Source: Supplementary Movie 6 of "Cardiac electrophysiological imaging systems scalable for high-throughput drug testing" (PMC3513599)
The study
The authors build simple, low-cost optical systems to record membrane voltage and intracellular calcium in isolated perfused guinea pig hearts and ventricular tissue slices, and try them out with a calcium channel blocker.

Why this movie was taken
It tests a high-speed consumer camera (Casio EX-FH100) for calcium imaging. A whole guinea pig heart, perfused at about 36 °C, is loaded with the calcium dye rhod-2 (brighter when calcium rises) and lit with a filtered green LED; an emission filter sits in front of the lens. Blebbistatin was used to suppress contraction. The heart is electrically paced at the apex at 5 Hz; no drug is mentioned for this recording. It is a single view, as saved by the camera before the authors' own processing, so the colours are camera colours, not a calcium scale. Recorded at 240 frames per second, played back at 30 (8 times slower). No scale bar or clock; the position of the apex in the frame is not stated.

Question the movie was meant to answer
Can changes in calcium fluorescence be seen in unprocessed consumer-camera footage of a paced heart, and if so, where and with what timing?

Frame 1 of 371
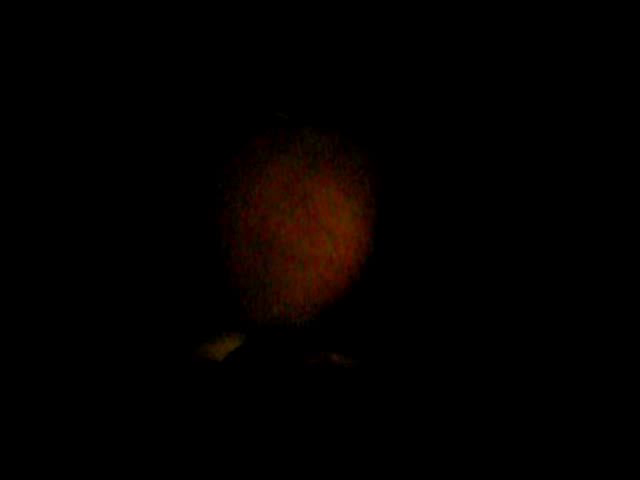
A guinea pig heart fills the view, mostly ventricular muscle, kept alive by warm perfusate and driven by a 5 Hz stimulus at its apex. In ventricular myocytes generally, each action potential opens L-type calcium channels, and the calcium that enters triggers a larger release from the sarcoplasmic reticulum through ryanodine receptors. SERCA and the sodium-calcium exchanger then clear it before the next beat. Gap junctions pass excitation from cell to cell, so the ventricles should brighten almost together, within some tens of milliseconds. Rhod-2 reports the calcium step, while blebbistatin blocks myosin, so calcium can cycle with little contraction to move the tissue under the camera. A 200 ms beat would span 48 frames if this file kept every camera frame, and fewer if conversion dropped some, so I count in frames until beats repeat.

The myocardium now gives a weak, grainy glow, stronger over one flank and fading toward the opposite side and the upper end. That gradient probably reflects uneven dye loading, illumination or surface curvature, rather than a calcium wave. The dim shoulder above the bright flank is probably an atrial appendage: in the authors' sinus-rhythm recording, the matching corner fires ahead of the ventricles. The low signal would suit late decay or diastole, but one frame cannot fix the phase; only a rise and fall repeating at the pacing interval would show that calcium is cycling.

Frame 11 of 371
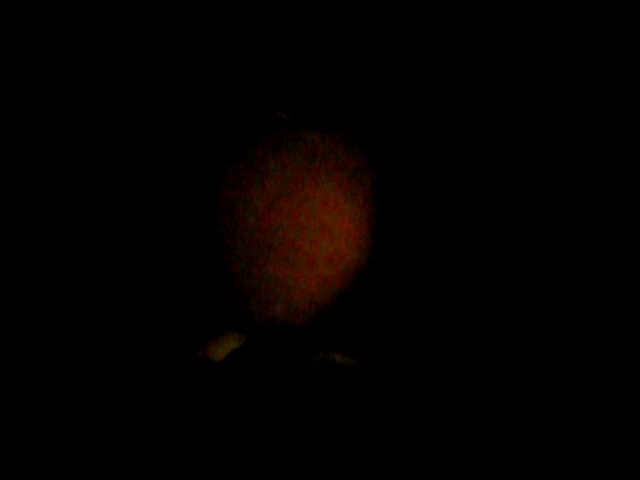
The ventricular myocytes are still lowering their calcium, and no upstroke appears over these 10 frames, about a fifth to a quarter of a paced beat. Rhod-2 fluorescence drifts down by roughly 4% over the brighter flank, 5% at the narrow lower end and 9% on the dimmer side. The change is small against the grain, but all three regions share its direction. In ventricular muscle generally, sarcoplasmic reticulum release raises calcium within a few tens of milliseconds, whereas SERCA and the sodium-calcium exchanger take much longer to lower it. A slow, shared fall therefore fits the tail of a transient running into diastole, as these transporters probably bring calcium back toward rest.

The brighter flank keeps its place and no front crosses the surface, which supports the earlier reading that the gradient is not a travelling wave. The heart's outline also holds still, as expected with myosin blocked or between beats.

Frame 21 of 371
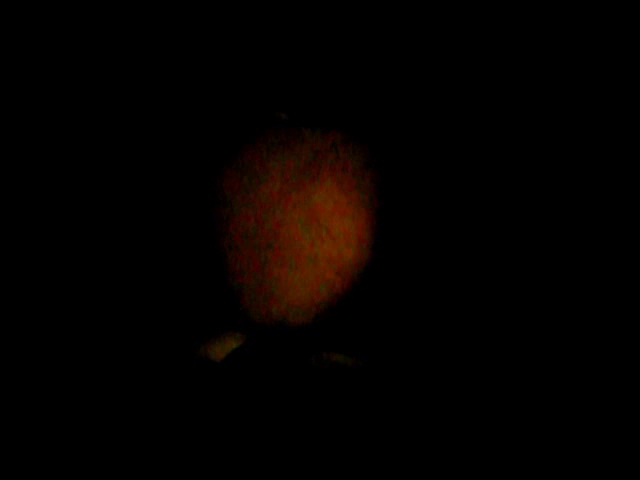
Two separate calcium transients begin here. The probable atrial appendage at the upper shoulder fires first, with rhod-2 fluorescence half risen by about frame 12 while the ventricles are still dim. The ventricular myocytes follow: the narrow lower end is half risen near frame 15, the dimmer side near 17 and the middle of the bright flank near 17 to 18. Each ventricular region rises in about 3 to 4 frames, roughly 15 ms. The two glowing objects beyond the heart do not brighten with it, which argues against a lamp change, and the heart's outline barely moves, so contraction is an unlikely cause. The quick rise fits L-type calcium entry triggering ryanodine-receptor release from the sarcoplasmic reticulum.

The ventricular order, from the narrow end to the flank with a lag of 10 to 12 ms, would suit excitation spreading through gap junctions from a stimulus at that end, which is probably the apex. An atrial beat conducted down the atrioventricular node would normally reach the ventricles through Purkinje fibres and brighten them more nearly together, so the atrium probably did not trigger this beat. One beat cannot show whether the two chambers are coupled.

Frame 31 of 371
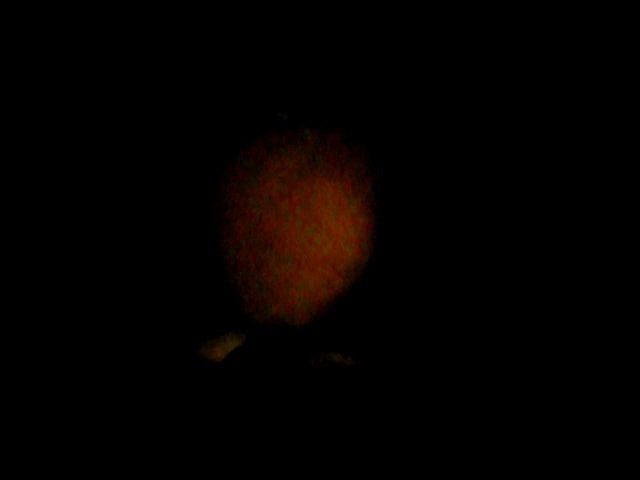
The ventricular myocytes pass from the peak of their transient into early decline. Rhod-2 fluorescence peaks around frames 20 to 22. By frame 31 the bright flank has lost about a sixth of its rise and the narrow lower end, which fired first, somewhat more, about a fifth to a quarter. The glowing objects outside the heart show no steady fall that would explain this.

The upper shoulder fades sooner and faster, having lost half of its rise by about frame 23, roughly 12 frames after it fired. That fits a separate, shorter transient in the atrial appendage; in general, atrial action potentials are shorter than ventricular ones.

A rise within a few frames followed by a slower turnover is the asymmetry expected of a calcium transient. In guinea pig ventricle, the long action potential plateau keeps some L-type current flowing, so entry and residual release probably still offset much of the removal by SERCA and the sodium-calcium exchanger. Slow calcium unbinding from rhod-2 could also broaden the peak.

No second front crosses the ventricles, and the outline holds steady, so contraction does not readily explain the change.

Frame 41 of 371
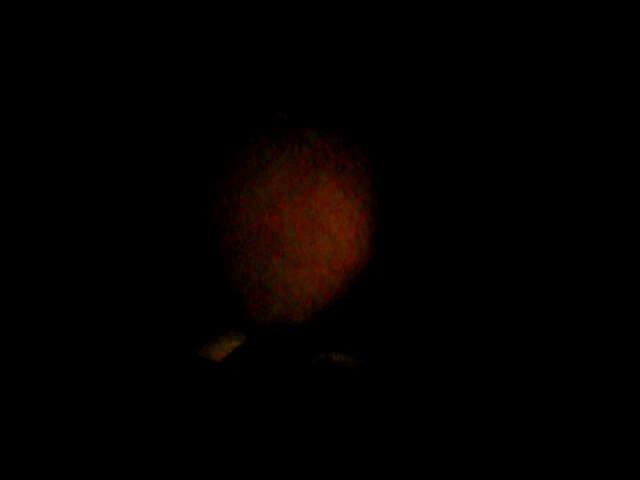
The ventricular myocytes are now lowering their cytosolic calcium quickly. Rhod-2 fluorescence falls across the bright flank, the dimmer side and the narrow lower end. The glowing objects outside the heart flicker but show no matching steady fall, so a fading lamp is unlikely. The outline hardly shifts, which also argues against motion.

The fall is slower than the rise: the flank takes about 20 frames from half rise to half decay, and about a quarter of its transient remains at frame 41. In guinea pig ventricle, SERCA probably does most of the removal and the sodium-calcium exchanger exports a smaller share, working harder once the membrane repolarizes. Release has probably largely ended, leaving these transporters to dominate, though this movie carries no voltage signal to show repolarization.

The decay has an order. The lower end reaches its halfway point near frame 34, the muscle just above it near 36 and the flank near 37, the same sequence in which they rose. Each region therefore holds raised calcium for about the same time, so recovery appears to follow activation.

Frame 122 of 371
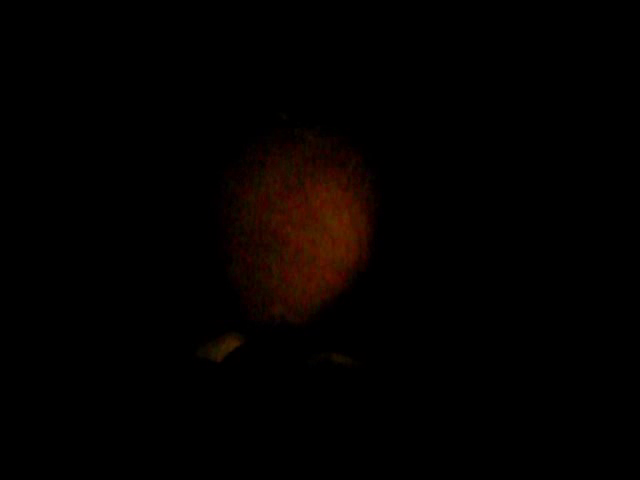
The ventricular myocytes run two more calcium cycles in this interval, with the same order of events as before. The narrow lower end is half risen near frame 55 and the middle flank near 58; in the next beat the lower end reaches that point near 95 and the flank near 98, and decay is well under way by frame 122. Seeing the lower end lead in each beat strengthens the reading that it is the paced apex, with gap junctions carrying excitation upward within 10 to 20 ms and each region then releasing its stored calcium.

The ventricular upstrokes are 40 frames apart. The authors' processed recording of 5 Hz apex pacing in a guinea pig heart holds 48 camera frames per beat, as 240 frames per second requires. This file therefore probably lost about one camera frame in six in conversion, and each frame is worth about 5 ms on average.

The atrial appendage fires on its own at about frame 76, 64 frames after its first transient and while the ventricles are already decaying. In the first beat it fired just before them, so the two chambers appear uncoupled.

At a similar phase of decay, the ventricles look much as they did at frame 41.

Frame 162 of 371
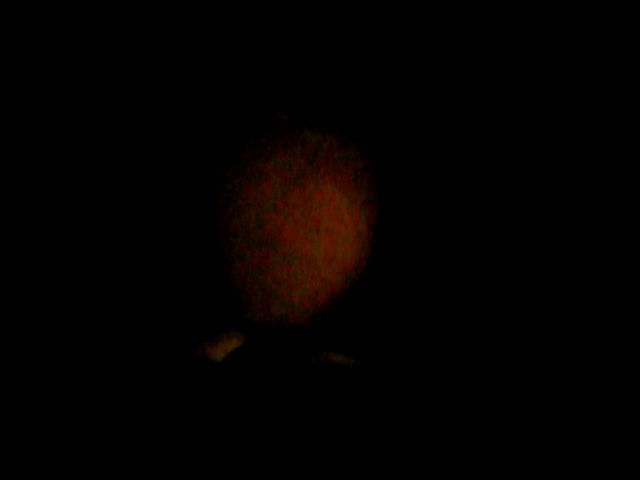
The ventricular myocytes complete another calcium cycle. Rhod-2 fluorescence runs down to a minimum near frame 132, the narrow lower end is half risen by frame 135 and the upper flank only near 138 to 139, again as expected of activation from the paced apex. Both flank and dimmer side peak around frames 142 to 145 and are falling by 155.

The atrial appendage fires near frame 140, this time just after the ventricles, and adds to the glow along the upper margin. Its interval is again 64 frames against 40 in the ventricles, about 320 ms against 200 ms. Its transient is also shorter, lasting about 11 frames at half height against about 20. An atrium driven backward from the ventricles would keep a fixed delay or skip whole ventricular beats; a steady 64-frame interval with a changing delay instead suggests its own pacemaker, probably the sinus node.

One beat on, the ventricles look much as they did at frame 122. SERCA and the sodium-calcium exchanger are probably removing about as much calcium per beat as enters the cytosol, with no visible alternans or dye loss.

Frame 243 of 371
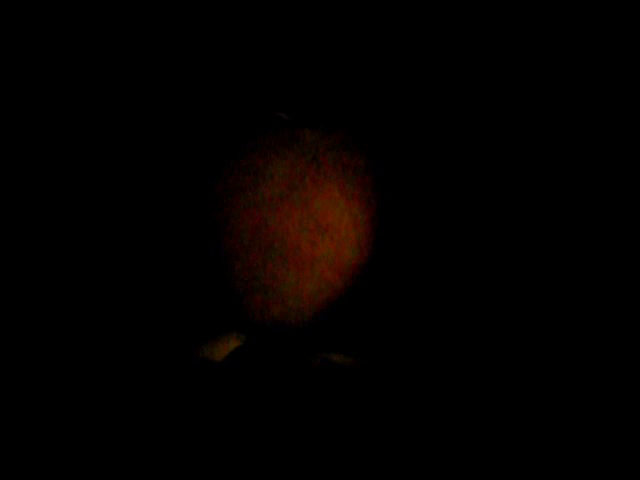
The ventricular myocytes keep cycling calcium in step with the stimulus, with upstrokes near frames 177 and 217, and after these two beats the muscle is back at nearly the same point of decay as at frame 162. In both beats the narrow lower end is half risen about 3 frames before the upper flank, which again supports activation from the apex. The ventricular signal stays high for about 10 frames, then falls.

Between those beats the atrial appendage fires alone, near frame 204, when the ventricles are close to their minimum. The upper shoulder brightens while the rest of the heart keeps dimming. No extra ventricular beat follows, and the next ventricular upstroke still starts at the lower end exactly on time. So the atrial beat neither captures nor delays the ventricles: the atrioventricular junction or the ventricles were probably still refractory, or the paced beat simply arrived first.

Before the upstroke, ventricular fluorescence drifts down ever more slowly from frame 203, with only the last few frames nearly level. At this pacing rate, SERCA and the sodium-calcium exchanger probably finish most of their work but leave little true diastole, although slow dye unbinding could also lengthen the tail. The glowing objects outside the heart show no comparable cycle.

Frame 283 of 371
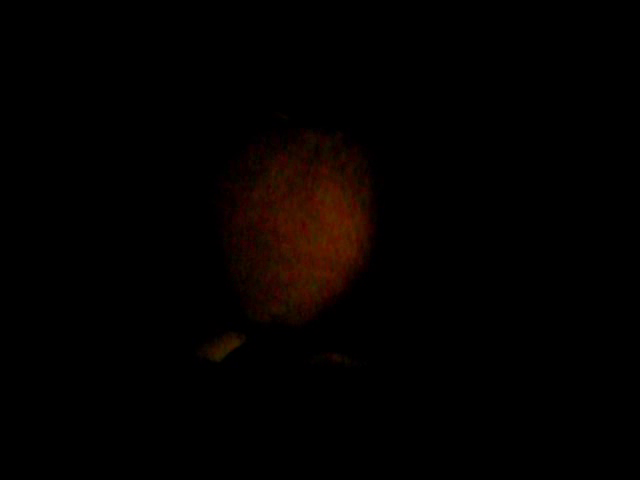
The ventricular myocytes fire one more calcium transient, again starting low. At frame 250 rhod-2 fluorescence is near its minimum over the ventricles. The narrow end is half risen near frame 255, the middle flank near 258 and the upper flank slightly later, so the muscle near the probable apex releases its calcium first, about 3 to 4 frames, or 15 to 20 ms, ahead. Stimulation there probably spreads through the working myocardium from cell to cell, rather than entering by the normal conduction system. In the authors' unprocessed sinus-rhythm recording, the visible ventricular surface brightens within about 2 frames and without this apex-first sweep, as Purkinje delivery would predict. With no scale bar, the delay gives an order but not a conduction velocity.

The atrial appendage fires near frame 269, well after the ventricles, so the late glow along the upper margin belongs to it and not to the ventricular beat.

The ventricular signal is falling by frame 275 and well down by 283, again more slowly than it rose, with the lower end reaching half decay a few frames before the flank. The upstroke comes 40 frames after the last, as expected if each stimulus captures. The muscle ends close to its level one beat earlier, so this pair of beats shows no obvious alternans.

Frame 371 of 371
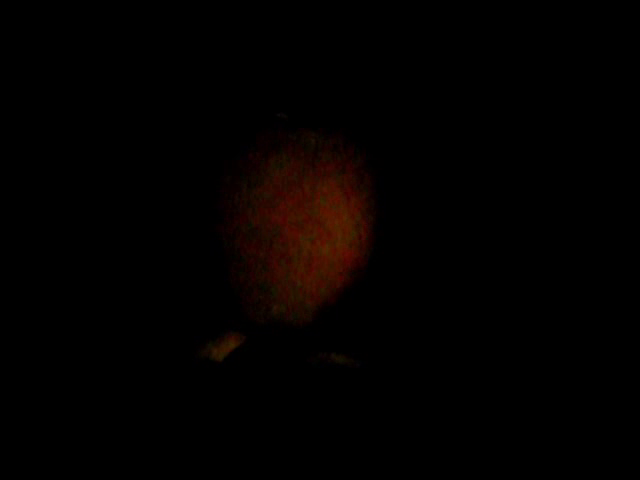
The ventricular myocytes complete two more calcium cycles, with upstrokes near frames 297 and 337, and the movie ends with calcium near its minimum just before another expected beat. In both, the narrow end is half risen near frames 295 and 335, about 3 frames ahead of the flank, again supporting activation from the probable apex. After the last upstroke the ventricular signal stays high to about frame 346, then falls until 371. SERCA and the sodium-calcium exchanger probably account for most of this slower fall. The lower end also reaches half decay first, near frame 355 against 357 in the flank, so recovery again follows activation.

The atrial appendage fires near frame 332, about 63 frames after its last transient and just before the ventricles, close to the relation it had in the first beat. It has slid through the ventricular cycle and back while both chambers kept their own intervals, which is atrioventricular dissociation.

The muscle is dimmer than at frame 283 mainly because it is later in its cycle, so this is not evidence of dye loss. The raw footage therefore resolves ventricular and atrial calcium cycling and the rough spread of each paced beat, but not absolute calcium or membrane voltage.

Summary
Ventricular myocytes cycled calcium nine times, with whole-heart upstrokes near frames 17, 57, 97, 137, 177, 217, 257, 297 and 337. The interval is a steady 40 frames. The authors' processed recording of 5 Hz apex pacing holds 48 camera frames per beat, so this file probably lost one frame in six in conversion. The heart was then following 5 Hz, and each frame is worth about 5 ms on average.

In ventricular muscle generally, L-type calcium entry triggers sarcoplasmic reticulum release, then SERCA and the sodium-calcium exchanger clear the calcium. Rhod-2 fluorescence fits that sequence: each ventricular region rose in 3 to 4 frames, stayed high for roughly 10 and was back to half about 20 frames after its rise. The narrow lower end led in every beat, so excitation probably spread from an apical stimulus through gap junctions. The outline stayed nearly still, as expected with blebbistatin blocking myosin. Beat strength showed no obvious alternation or lasting decline.

A second rhythm ran beside this one. The upper shoulder of the heart, probably an atrial appendage, fired six times, near frames 12, 76, 140, 204, 269 and 332, about every 64 frames. It fired before, during and after the ventricular transients in turn, so atria and ventricles were dissociated.

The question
Yes for presence and order, with limits on exact timing. Calcium-dependent fluorescence changes are visible in the unprocessed footage across the ventricular surface and in the atrial appendage. The absolute change is largest over the bright flank and adjoining lower muscle, but the proportional change is larger at the lower end and dimmer side. The glowing objects outside the heart vary by no more than about a tenth as much, which argues against lamp flicker.

Ventricular timing is 40 frames per beat, or 200 ms if one frame in six is missing. Because the gaps between surviving frames may be uneven, single delays are good to only about one frame. Averaged over the nine beats, activation sweeps from the narrow end to the upper margin in about 4 frames, roughly 20 ms. With no scale bar and an unstated apex position, this gives a direction but no conduction velocity.

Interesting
The atrium ignored the ventricles. The likely cause is that apical pacing at about 300 beats per minute outran a sinus rhythm of about 187, while ventricle-to-atrium conduction was blocked. In the authors' unprocessed sinus-rhythm movie the same corner fires about 10 frames before each ventricular beat, which supports calling it atrial. I am confident of the dissociation but less sure of the pacemaker site and where conduction fails. An atrial electrogram, slower ventricular pacing and pacing from the atrium would test this.

Recovery follows activation. The lower end reaches half decay before the flank in all nine beats, and transient duration is about 20 frames in both, so the order of decay needs no regional difference in calcium clearance. Pacing from the base should reverse it, and simultaneous voltage imaging would show whether repolarization keeps the same order.

There is little true diastole. Ventricular fluorescence falls ever more slowly and is nearly level for only the last few frames, whereas the slower sinus-rhythm movie shows a long flat interval. Clearance may be barely complete at this rate, but slow dye unbinding could contribute. Slower pacing, a faster low-affinity dye and partial SERCA inhibition would separate these.

Release and reuptake seem balanced: ventricular transient size differs by only a few percent from beat to beat, with no large-small pattern. Small local alternans could still hide in the grain; faster pacing would test this.

